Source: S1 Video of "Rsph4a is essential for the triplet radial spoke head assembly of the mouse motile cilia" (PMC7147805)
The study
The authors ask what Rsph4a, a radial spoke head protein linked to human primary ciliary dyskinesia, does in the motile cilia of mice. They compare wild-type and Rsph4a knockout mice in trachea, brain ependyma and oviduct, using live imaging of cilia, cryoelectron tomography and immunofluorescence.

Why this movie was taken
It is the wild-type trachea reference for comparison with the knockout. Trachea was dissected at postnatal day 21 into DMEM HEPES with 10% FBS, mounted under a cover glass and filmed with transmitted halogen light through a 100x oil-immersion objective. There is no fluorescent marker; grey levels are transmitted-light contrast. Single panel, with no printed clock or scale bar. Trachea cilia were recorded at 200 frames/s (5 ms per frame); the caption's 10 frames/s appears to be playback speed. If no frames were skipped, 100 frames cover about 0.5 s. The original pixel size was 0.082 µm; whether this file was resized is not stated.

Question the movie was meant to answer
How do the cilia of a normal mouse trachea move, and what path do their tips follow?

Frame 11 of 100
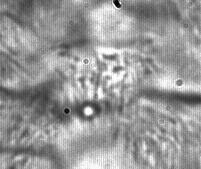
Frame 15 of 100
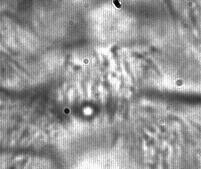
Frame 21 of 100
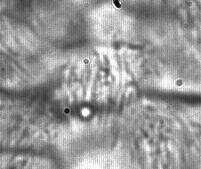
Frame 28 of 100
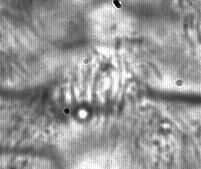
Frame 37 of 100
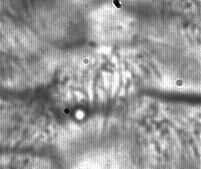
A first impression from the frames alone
The droplet's path is an open loop, leaving it shifted in the inferred effective-stroke direction after one beat. Seen: the droplet goes left, then comes back to almost the same sideways position by about frames 76-96. It leaves along a line nearer the tuft and returns along a line farther from it. When the tuft regains its earlier posture (frames 9 and 96), the droplet sits beyond its starting level, away from the tuft, by roughly one-fifth of its sideways travel (estimated by eye from the contact sheets). The dark dot beside it does not move. The notes called this rocking and drew no flow direction from it. Established: at low Reynolds number a reciprocal path gives no net transport, so a path that encloses area and leaves a residual displacement is what a pumping beat needs. Inference: the droplet may be a crude probe of a non-reciprocal beat, and its net shift agrees with the stroke direction inferred from ciliary speeds. Only one cycle was seen, and rolling or a focus change could also move the bright core.

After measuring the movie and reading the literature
Droplet beside beating cilia makes an open loop
In one film, one droplet beside one tuft of beating mouse airway cilia swung sideways, returned by a different line and ended about 0.17 micrometres lower after one beat, which is too little to say whether the cilia were pumping it.

The decisive test cannot be run: the posted film contains one beat of one droplet beside one tuft, so whether its shift adds up is unknown.

What is seen is sound. The droplet swings 9.9 px left and back, about 0.8 um, and over most of the swing it returns up to 2.9 px farther from the tuft; near the left end the two lines cross. Between frames 7-11 and 94-98 its sideways position agrees to 0.02 px, but the core is 2.1 px lower and the fitted ring 1.8 px lower. All edges move the same way. Quiet tissue moved at most 0.18 px and localisation noise is under 0.1 px. The reference dot is probably dust, so the tissue patches are the proper check.

Some tests favour the first reader's interpretation. The central tuft truly returns to a similar posture: r=0.49 for frames 9 and 96, against at most 0.09 for pairs 25-77 frames apart. Downward ciliary motion is about 1.6 times faster than upward in all three parts of the tuft, so a downward effective stroke is supported. The droplet falls 3.7 px in frames 15-36 and does not regain it all.

Others count against it. The main swing is across the beat. While optical flow of the tuft is most strongly downward, in frames 1-15, the droplet moves slightly up. The offset depends on phase, from 1.4 px at frame 1 to 2.2 px at frames 10-13. Neighbouring upper-left cilia do not return.

No other opened film (0 of 5) offers a matching droplet. In S6, knockout oviduct, a dark particle makes seven turning-point steps from -1.95 to +2.05 px, three negative and four positive. Single-beat leftovers of this size therefore occur with either sign. But tissue and genotype differ, the particle's apparent area follows its height, and the last steps are all positive, so S6 neither shows nor excludes accumulation.

The source paper shows the same field in Fig 1B but traces only a ciliary tip. Its 5 s recordings would hold about eleven such beats. The nearest opened paper tracks a bead on an isolated tracheal cilium, with different effective and recovery paths and calculated net flux.

I keep the open loop, 1 of 1 beat, as real. Pumping, tethering and an unrepeated beat remain unseparated; I favour the last.

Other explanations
1. Net transport along the effective stroke (about 22%). Needs accumulation: not testable. For: an independent kymograph-slope test finds downward tuft motion faster than upward in 3 of 3 parts of the tuft (medians 1.83 v 1.17, 1.94 v 1.15, 1.88 v 1.16 px/frame), so a downward effective stroke is supported, as the first reader inferred; the droplet moves +3.7 px down in frames 15-36 and regains only 0.8 + 0.8 px in frames 42-86. Against: one beat; main swing is sideways, across the tuft's vertical beat; in frames 1-15, when optical flow of the tuft is most strongly downward, the droplet moves 0.36 px up.

2. Droplet tethered to, or squeezed by, cilia or a cell edge (about 13%). For: bounded 0.8 um swing with pauses. Against: no tether visible. Not separable.

3. Rolling, height or focus change as the main cause (about 4%). For: core elongates; core offset exceeds ring offset by 0.3 px. Against: ring and all edges move together.

4. Drift or noise (<1%): 0.18 px at most, and under 0.1 px.

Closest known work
Nearest opened: PMC6197291 (passages). A bead fixed to the tip of an isolated tracheal cilium takes different effective and recovery paths, and net flux per beat is calculated. Same: a loop that does not retrace, from an asymmetric tracheal beat. Differs: the bead is attached to the tip, so it reports the cilium, not the net step of a separate object.

PMC5510807 (opened, passages): free 4.5 um beads near human nasal cilia; states that beat asymmetry gives net flow along the effective stroke. Differs: ciliated edges, bead trajectories used for velocity, not one droplet within one beat.

PMC2654158 and PMC8008965 (not opened; search openings only): particle transport and directional flow in mouse trachea. PMC7147805 (source, opened): tip paths only.

Left as new: only this single within-beat path of a droplet beside an intact wild-type mouse tracheal tuft.

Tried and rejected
Rejected as main causes: drift, noise, core-only optical shift. The dark dot was rejected as a tissue reference. A constant per-beat shift is not what is seen.

My first draft was corrected: it said the tuft recurred only partly, but the null test shows a clear recurrence; it called stroke asymmetry modest, but a second method gives about 1.6-fold in 3 of 3 tuft parts; and it said S6 steps did not clearly accumulate, which is equally consistent with a late one-way trend.

Right-band and upper-left patches were not used for drift because cilia move there. S7 was opened last; its conspicuous dark dot looks fixed on the sampled frames and it shows no obvious moving tracer.

